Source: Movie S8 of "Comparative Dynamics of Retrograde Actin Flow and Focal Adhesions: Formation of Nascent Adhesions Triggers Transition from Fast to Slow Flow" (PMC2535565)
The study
The authors film cultured cells spreading on a surface, by enhanced phase contrast and fluorescence microscopy, to compare the dynamics of focal adhesions with those of the actin network at the cell edge. Earlier work had described two zones there, an outer lamellipodium and an inner lamellum, which differ in the speed at which actin moves back from the edge.

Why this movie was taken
It views adhesions and actin together by double fluorescence, alongside other movies that pair phase contrast with the adhesion marker. It shows part of a spreading REF-52 rat fibroblast with no drug treatment stated. Red is YFP-paxillin, a marker of adhesion sites; cyan is microinjected rhodamine-actin, which labels the actin network; strong overlap of the two looks white. Single merged panel, epifluorescence. Field of view 25 µm × 19 µm; total elapsed time 8 min; the frame interval is not stated for this movie. No clock or scale bar is visible in the frames supplied.

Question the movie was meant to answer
Where and when do adhesion sites change near the cell edge during spreading, and how, if at all, does this relate to the actin zones there?

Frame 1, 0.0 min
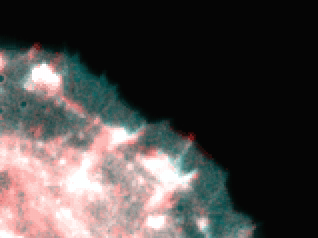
This rat fibroblast is spreading by pushing out a thin sheet of actin while anchoring itself through integrin adhesions. In such cells generally, filaments polymerise at the membrane, largely as an Arp2/3-branched network, and the lamellipodium flows rearward as membrane tension and myosin push and pull on it. Behind it, the lamellum moves more slowly, with myosin-bearing bundles. Paxillin, a scaffold recruited to integrin clusters, marks where the network can grip the substrate. The experiment asks whether adhesions form and grow at particular places relative to these two zones.

At this moment the cell has a lamellipodium roughly 2–4 µm deep, rich in actin and mostly poor in paxillin. Large bodies bright in both paxillin and actin line its inner border, and a narrow paxillin-rich strip joins two of them. They could be large adhesions marking the lamellipodium–lamellum boundary, or ruffles and folds that look bright because they are thick; one still frame cannot tell, and it shows no flow speeds. Thin actin bundles reach from some of them toward the edge, probably microspikes embedded in the sheet. One carries a faint paxillin streak and ends near a small paxillin spot at the margin, which could be a nascent contact, or edge movement between the two exposures. Further inside, paxillin and actin signal is dense, partly because the cell is thicker there.

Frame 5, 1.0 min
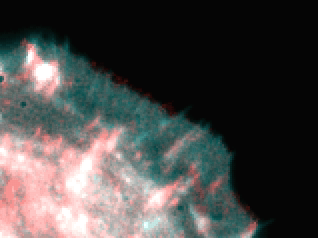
The cell is pushing its edge outward by roughly 0.3–1.7 µm in a minute, fastest next to the microspike, so actin assembly at the membrane is outrunning retrograde flow. Two of the brightest bodies behind the lamellipodium have mostly collapsed by 0.8 min in both paxillin and actin, and the strip joining one of them to a neighbour fades. They were probably ruffles or thick folds, bright because of their depth, so they do not securely mark the lamellum boundary.

Their flattening probably feeds the widening sheet. It leaves slender, radial adhesions in view, and one aligned with the edge-directed bundles holds its place, as integrin-anchored contacts should. The faint paxillin streak along the microspike sharpens and lengthens within the lamellipodium, and fainter streaks appear beside it, probably young contacts gripping fresh territory. A patch at the far corner of the margin also brightens, and could be a contact or a new fold. The margin's paxillin spot has vanished, and the faint paxillin rim now seen is probably edge motion between exposures.

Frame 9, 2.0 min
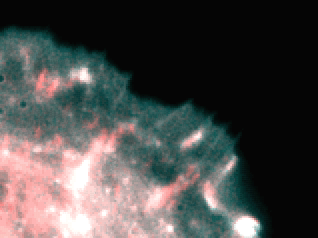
The cell is turning an early contact into a stable anchor while its edge advances unevenly. The young paxillin streak on the microspike path condenses by about 1.5 min into a short, bright bar rich in paxillin and actin, then stays put, still within the lamellipodium. This probably reflects integrin clustering and scaffold recruitment, with the microspike's bundle serving as a template.

The remaining large fold flattens, shedding actin signal and exposing two short radial paxillin streaks near its base, probably adhesions it had hidden. A new bright body beside it shows at 1.8 min in actin alone, but the paxillin image was not renewed at that moment, so it says nothing about recruitment order.

The margin advances about a micron on one stretch, while its neighbour pulls back slightly into a notch. On the far flank, just past the bar, the indented edge thickens into a bright seam and faint actin spreads beyond it, probably as a fold is overtaken by fresh protrusion. The patch at the far corner swells and rounds up, so it is more likely a fold than an adhesion.

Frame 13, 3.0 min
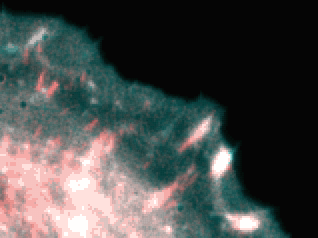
The cell lengthens the paxillin signal on the microspike path where its margin stalls. The bar grows from about 2.4 to 3.8 µm, its inner end held in place while its outer end extends toward the margin. Meanwhile the far flank just beyond it pulls back by about half a micron, so the tip now sits close to the edge. Its actin brightens until about 2.8 min, then dims, leaving a paxillin-rich inner tail. Pulling on a gripped bundle may recruit more scaffold, although a fold gathering over the adhesion could supply much of the added length and brightness.

A darker, actin-poorer zone now lies just inside the bar, and at about 2.2–2.5 min a thin actin seam along its outer border runs toward the bar's inner end. The probable lamellipodium–lamellum boundary has therefore come up to a contact that was already there.

The retreating flank gathers into a bright body within 30 seconds, too fast and thick for adhesion growth; the lamellipodium has probably buckled there. Further along on either side, the sheet advances by a micron or more.

The older fold flattens away, while the two radial paxillin streaks beside it stay put and sharpen, supporting their identity as adhesions. A new actin-rich bar, flanked by paxillin streaks, appears too late to classify.

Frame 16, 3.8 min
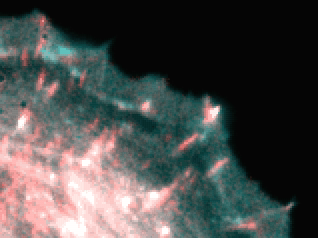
The cell is resuming protrusion, its margin gaining about a micron on several stretches, while its folds relax and leave anchors behind; only the stretch beside the older fold's site pulls back, by about 0.8 µm. The bright body on the retreating flank flattens by 3.5 min into a slender radial paxillin bar that then stays put. The fold farther along the flank similarly thins to a streak. Their contacts may have been hidden by thickness or formed as the folded sheet pressed down.

The long bar breaks up: about 2 µm of paxillin-rich inner bar persists, while its middle disappears. Much of its earlier lengthening was therefore probably a fold gathered on the adhesion. A separate patch appears nearer the margin at 3.5 min, rich in paxillin but poor in actin, as an adhesion would be. By 3.8 min it gains actin and broadens, so a new fold may be gathering on it.

Between the inner bar and the flank bar, the darker zone moves about 0.7 µm outward from 3.5 to 3.8 min while the margin hardly moves, so the probable lamellum is advancing between contacts already in place. On the other side, a thin actin seam separates the lamellipodium from a dark strip, with several adhesions at or near it. Rearward-moving actin may pile up there where adhesions resist it, though a flattening fold is also possible. The unclassified actin-rich bar spread sideways and dispersed, as a fold would.

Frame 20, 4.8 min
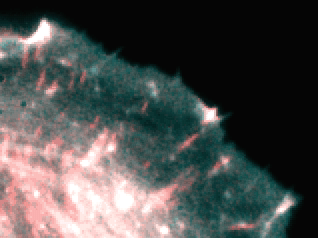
The cell is moving its lamellipodium outward past adhesions that stay fixed to the substrate. The bays between corners of the margin fill by about a micron, giving a straighter edge, and the darker inner zone widens outward behind it. Between the inner bar and the flank bar, the zone's border by 4.2 min lies about a micron outside its 3.5 min position, while the margin there stalls, so the lamellipodium narrows to about 1.5 µm. Lamellum is probably replacing lamellipodium between contacts already made. The paxillin patch just outside the actin seam thins by 4.2 min to a slender streak that holds its place and now lies within the darker zone. An adhesion can therefore pass from lamellipodium to probable lamellum without moving, as the boundary advances over it. Neighbouring radial streaks also persist.

The seam itself fades within about 30 seconds while the dark zone spreads, so it may have been a flattening fold rather than an actin pile-up.

The corners stall. At the corner beside the older fold's site, the margin retreats by up to about 0.9 µm and gathers into a thick bright body. The outer patch on the bars' axis rounds up with actin, so a fold now covers it. An inner bright body fades by 4.5 min, unlike the stable streaks.

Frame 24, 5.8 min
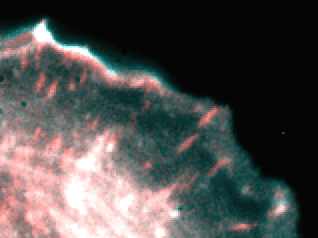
The cell is losing its hold on one stretch of lamellipodium, which retreats and folds into a ruffle, while anchors behind it stay put. Along the concave flank, between the bars' corner and the corner by the older fold's site, a paxillin-rich arc appears by 5.2 min, becomes a seam and by 5.8 min is a very bright rim. The margin falls back by up to a micron, and its blurred outer haze suggests a sheet lifting out of focus. Actin outside and paxillin inside probably reflects movement between exposures, not sorted proteins. REF-52 lamellipodia that adhere poorly, on soft gels, also ruffle strongly [PMC4167701]; here the radial paxillin streaks about 1.5–2 µm inside the ruffle persist, so folding spares the anchored region.

On the bars' corner, the bright body disperses by 5.0–5.2 min, uncovering a slender paxillin bar that stays fixed as the margin moves outward by 0.5 µm or more. It lies within about half a micron of the actin-poor paxillin patch of 3.5 min, so the adhesion probably predates the fold.

From 5.2 min, a sharp border with a bright actin seam links this corner bar to the flank bar, with dark zone behind and lamellipodium ahead. Both contacts were there first, so the probable lamellum has advanced as far as existing adhesions. The far corner broadens too, while the bay beside it barely advances.

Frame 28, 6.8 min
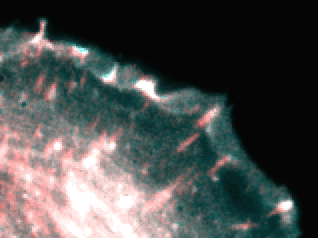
The cell is laying its folded lamellipodium back down along the concave flank. The ruffle's ridge draws further inward and stays bright until about 6.2 min, then by 6.5 min opens into a thin, actin-rich sheet reaching about 1–1.5 µm beyond it. Assembly at the margin's usual pace would be too slow for that, and the blurred haze outside the ruffle gives way to the sharp sheet, so a raised sheet probably settled. The earlier retreat was therefore probably partly lifting rather than true withdrawal.

The sheet now meets a darker inner zone along a sharp border, probably the lamellipodium–lamellum boundary. Little paxillin lines that border, while radial adhesions farther in stay put, so a boundary can lie well outside these anchors, at least briefly. The sheet is already gathering into bright bodies, probably new folds, as if poorly gripped.

On the far flank the border still runs between the corner bar and the flank bar, creeping outward by under half a micron. Beyond the flank bar, actin in the dark zone falls to about half that of the sheet, and this zone's border moves roughly 0.8 µm outward. The margin beside the corner bar advances up to about 0.8 µm while the bar stays fixed. Near the far corner, the margin dips by about half a micron until 6.2 min and then recovers, leaving a bright body with a paxillin tail.

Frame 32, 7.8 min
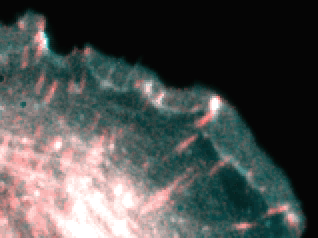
The cell now spreads its far flank as a smooth, flat lamellipodium, its margin filling the bay by roughly 1–1.5 µm while its adhesions hold. The border of the darker inner zone hardly follows: it stays within about 0.2 µm on this flank, so the lamellipodium widens to about 3 µm. A thin actin seam brightens along that border by 7.8 min, running between the two corner adhesions and meeting the flank bar between them, with small paxillin spots along it. The border was already there with these contacts before the seam sharpened, so the seam probably marks rearward-moving actin gathering where gripped contacts slow it. A boundary that stays with adhesions while the margin leaves it is the clearest sign so far that they are linked, though flow speed is not measured here.

On the concave flank, the poorly gripped sheet gathers into a ruffle by 7.2 min, which shrinks and disperses as the margin retreats by about a micron. Radial adhesions behind it persist, and one lengthens inward by about half a micron, perhaps maturing under tension. Beyond the ruffle, sheet fills in beside the spike.

The bright body capping the corner bar from 7.5 min is probably another fold.

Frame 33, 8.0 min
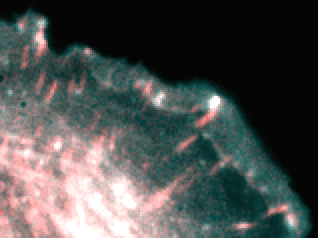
The cell is still pushing its margin forward, gaining roughly 0.3–0.5 µm near the corner bar and 0.1–0.4 µm along the far flank in about 15 seconds, probably because actin assembly outpaces retrograde flow. The actin associated with the bars holds its place, but the paxillin image is not renewed in this last step, so whether adhesions changed here cannot be judged.

The actin seam has largely merged into the sheet next to the flank bar, while its stretch nearer the far corner remains. The border between sheet and darker zone nevertheless stays where it was. The border therefore does not depend on a continuous actin ridge; contacts along it may help hold it, but without flow measurements that remains a guess.

Along the concave flank, one bright body loses actin while its inner neighbour brightens, so folding continues there. Sheet fills in beside the spike. The actin-rich cap on the corner bar persists, probably still a fold over the adhesion.

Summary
This spreading fibroblast extends a thin actin sheet over paxillin-marked contacts that stay fixed to the substrate. Its margin moves out by 3–5 µm on most stretches over 8 min, in alternating bouts, but only about 1–2 µm along much of the concave flank. From 0 to 2 min, large bright folds flatten, revealing slender radial paxillin streaks. By about 1.5 min, a streak along a microspike condenses into a bar, whose inner part persists to the last paxillin image (7.8 min), shifting less than 0.5 µm. Around 3 min a flank stalls and folds, then relaxes to leave a second bar. From 3.5 to 4.2 min, the darker, actin-poorer zone, probably lamellum, moves about a micron outward between these bars while the margin there stalls. A third bar, on the first bar's axis, emerges from beneath a fold at 5.0–5.2 min, near a paxillin patch seen at 3.5 min. The concave flank lifts into a ruffle at 5.8 min and probably settles back by 6.5 min, while adhesions behind it hold. From 6.8 to 8 min the far flank spreads smoothly, with its inner border left at the adhesions. Assembly outpacing rearward flow probably drives the advance, with adhesions resisting that flow.

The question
The movie answers much of this. Paxillin contacts arise near the edge, within the lamellipodium (1.5–2.0 min), and often coincide with folds (3.5 and 5.2 min). They then stay put while the zone border advances to or past them (2.5, 3.5–4.2 and 5.2 min). On the far flank the bars are in place before the border reaches them. From 5.5 to 8.0 min the border between them moves only about 0.5 µm while the margin gains about 1.5 µm. This order is consistent with new adhesions setting where the lamellum ends. A companion phase-contrast movie of the same cell type agrees: paxillin spots appear in the lamellipodium, dark folds gather at them, and the boundary moves out to them. At 6.8 min, however, the concave flank's border runs outside the main adhesions with little paxillin, so the match is not constant. Flow speed is not measured, folds can mimic adhesions, and sequence alone does not prove cause.

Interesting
1. Adhesions form in series along one axis. The corner bar appears about 2.6 µm outward of the older bar, centre to centre and nearly in line with it (5.2 to 7.8 min). The older one began on a microspike, so an actin bundle may template successive contacts. The alignment is clear, the mechanism speculative. Inhibiting formins or Ena/VASP should scatter new contacts if bundles guide them.

2. Folds and new adhesions share places (3.5 and 5.2 min). The corner patch is paxillin-rich and actin-poor at 3.5 min, before the bright body covers it, so the lamellipodium may crumple against a fresh grip rather than the fold creating it. I am moderately sure of this order at the corner, less so at the flank bar. TIRF imaging of paxillin, with a membrane marker for thickness, would test it.

3. The actin-poorest areas lie directly behind the border, between adhesions, on the far flank. From 4.8 to 6.2 min actin there falls by about half, to roughly half that of the sheet. Lamellipodial actin may disassemble there before lamellar bundles form, but paxillin signal is also low, so thinner cytoplasm probably contributes. Actin speckle microscopy with a volume marker, and cofilin depletion, would separate these.

